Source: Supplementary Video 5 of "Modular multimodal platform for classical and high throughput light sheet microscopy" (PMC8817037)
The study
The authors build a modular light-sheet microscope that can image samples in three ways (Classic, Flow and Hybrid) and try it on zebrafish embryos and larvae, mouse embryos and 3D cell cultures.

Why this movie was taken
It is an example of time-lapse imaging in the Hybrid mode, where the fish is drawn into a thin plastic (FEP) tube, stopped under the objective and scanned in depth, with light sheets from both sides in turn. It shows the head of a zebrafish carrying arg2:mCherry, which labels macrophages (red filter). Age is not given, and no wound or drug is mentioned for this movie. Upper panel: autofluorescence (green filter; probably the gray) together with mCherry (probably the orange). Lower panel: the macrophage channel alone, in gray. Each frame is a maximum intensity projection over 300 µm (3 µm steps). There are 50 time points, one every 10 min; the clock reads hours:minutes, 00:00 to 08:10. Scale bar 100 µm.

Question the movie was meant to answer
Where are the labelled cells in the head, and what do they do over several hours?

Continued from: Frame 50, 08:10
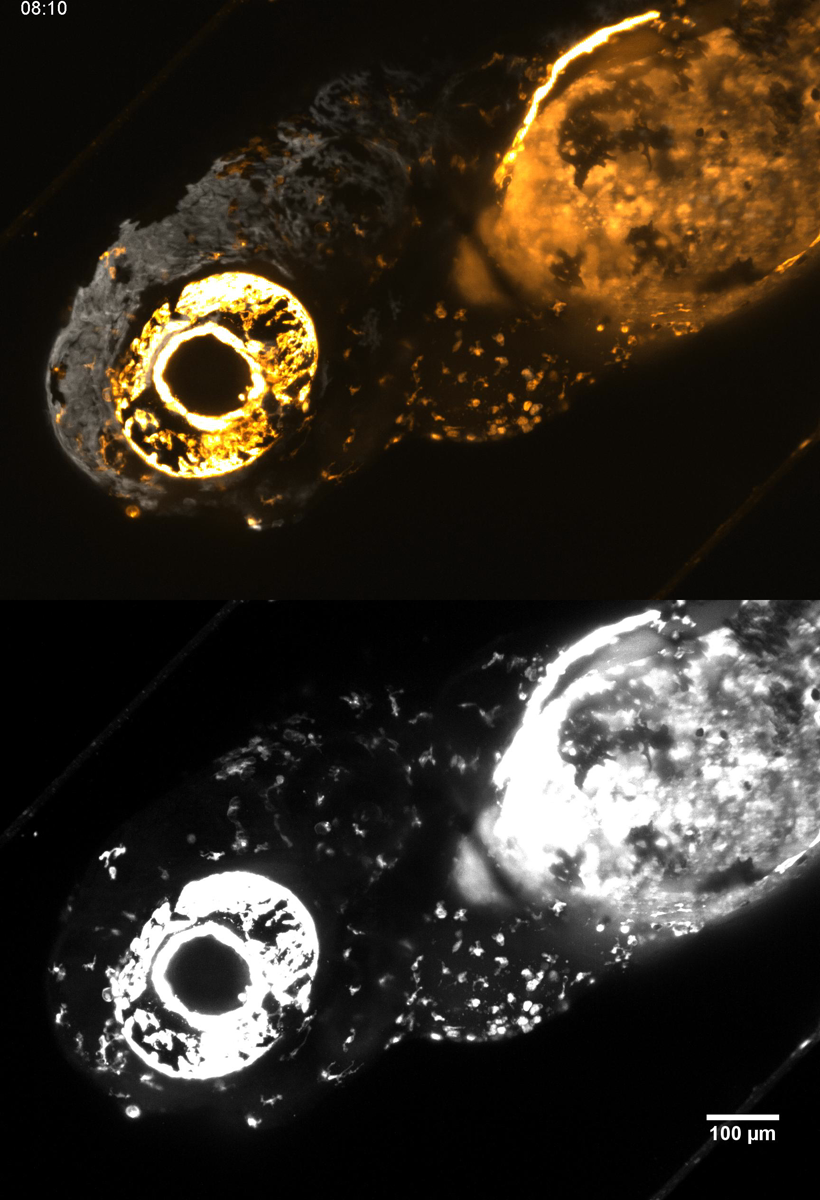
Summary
Macrophages keep a tissue under watch by probing with protrusions, crawling, pausing and moving on, each cell without a shared destination. Here, arg2:mCherry cells did this throughout the head and the tissue between eye and yolk. By 01:10 many had changed place and outline, while compact cells in front of the eye and a dim group over the midbrain stayed. Several bright cells could be followed from scan to scan: one crept about 90 µm beneath the ear (01:10-02:20), one crossed over the midbrain by about 110 µm (03:40-04:40), and one descended toward the eye (04:40-05:40), then ran forward along its upper edge (06:10-06:50). Their net speed was roughly 1 to 2 µm per minute. Other cells drew out threads of 60 to 100 µm, some followed by travel and some simply shortened. Branched cells repeatedly touched or wrapped rounded stationary ones in front of the eye (04:30-05:50, 07:00-07:50), then left at least some intact. A small group behind the eye at 05:40-05:50 had thinned by 07:00. At 08:10 the cells were still dispersed. This fits baseline surveillance; mCherry does not show what drives a cell to stay or go.

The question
The movie answers it in good part. It clearly shows where labelled cells lie: around the eye, over the midbrain, ear and hindbrain, along the ventral head margin, and most densely between eye and yolk, probably over the pericardium. Iris, eye-pigment and yolk signal hide any macrophages there. It shows that many cells reshape and relocate without gathering at one site, and it gives routes for a few bright, isolated cells. In the dense region, cells change too much in 10 minutes to follow reliably, and the projection merges 300 µm of depth. Contact, engulfment and inflammatory state remain unknown. Identity rests on the reporter: another arg2 line labelled resting ionocytes and not resting macrophages (PMC10163355), so movement and branching argue for leukocytes, but rounded stationary cells are uncertain.

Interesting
First, distinct labelled cells over the brain, ear and hindbrain rise from about 15 per scan in the first 100 minutes to about 22 after 03:20, then level off, while the region between eye and yolk changes little. Macrophages might be colonising the head, as yolk-sac macrophages do in young zebrafish (PMC6451432), but rising reporter expression or a shift in imaged depth could look similar. Confidence is moderate for the rise, low for its cause; 3D counts and photoconverting cells near the yolk would test it.

Second, rounded cells in front of the eye stay put for hours and are visited by branched ones. They could be resident macrophages, ionocytes or dying cells under inspection. The behaviour is clear, the identity is not; an mpeg1 reporter, ionocyte staining and a cell-death dye would help. A few rounded cells at the edge between eye and yolk also stay, but most there turn over, and that tissue is seen edge-on.

Third, two bright rounded bodies stand out beneath the head at 08:10. One swelled from a faint body after 07:30; the other took the place of a granular body by 08:00, beside an autofluorescent patch that was already there, so its pale look does not mean signal in both channels. Rounding, death or uptake of debris could each explain them. Confidence is low; faster 3D imaging with a cell-death dye would decide.

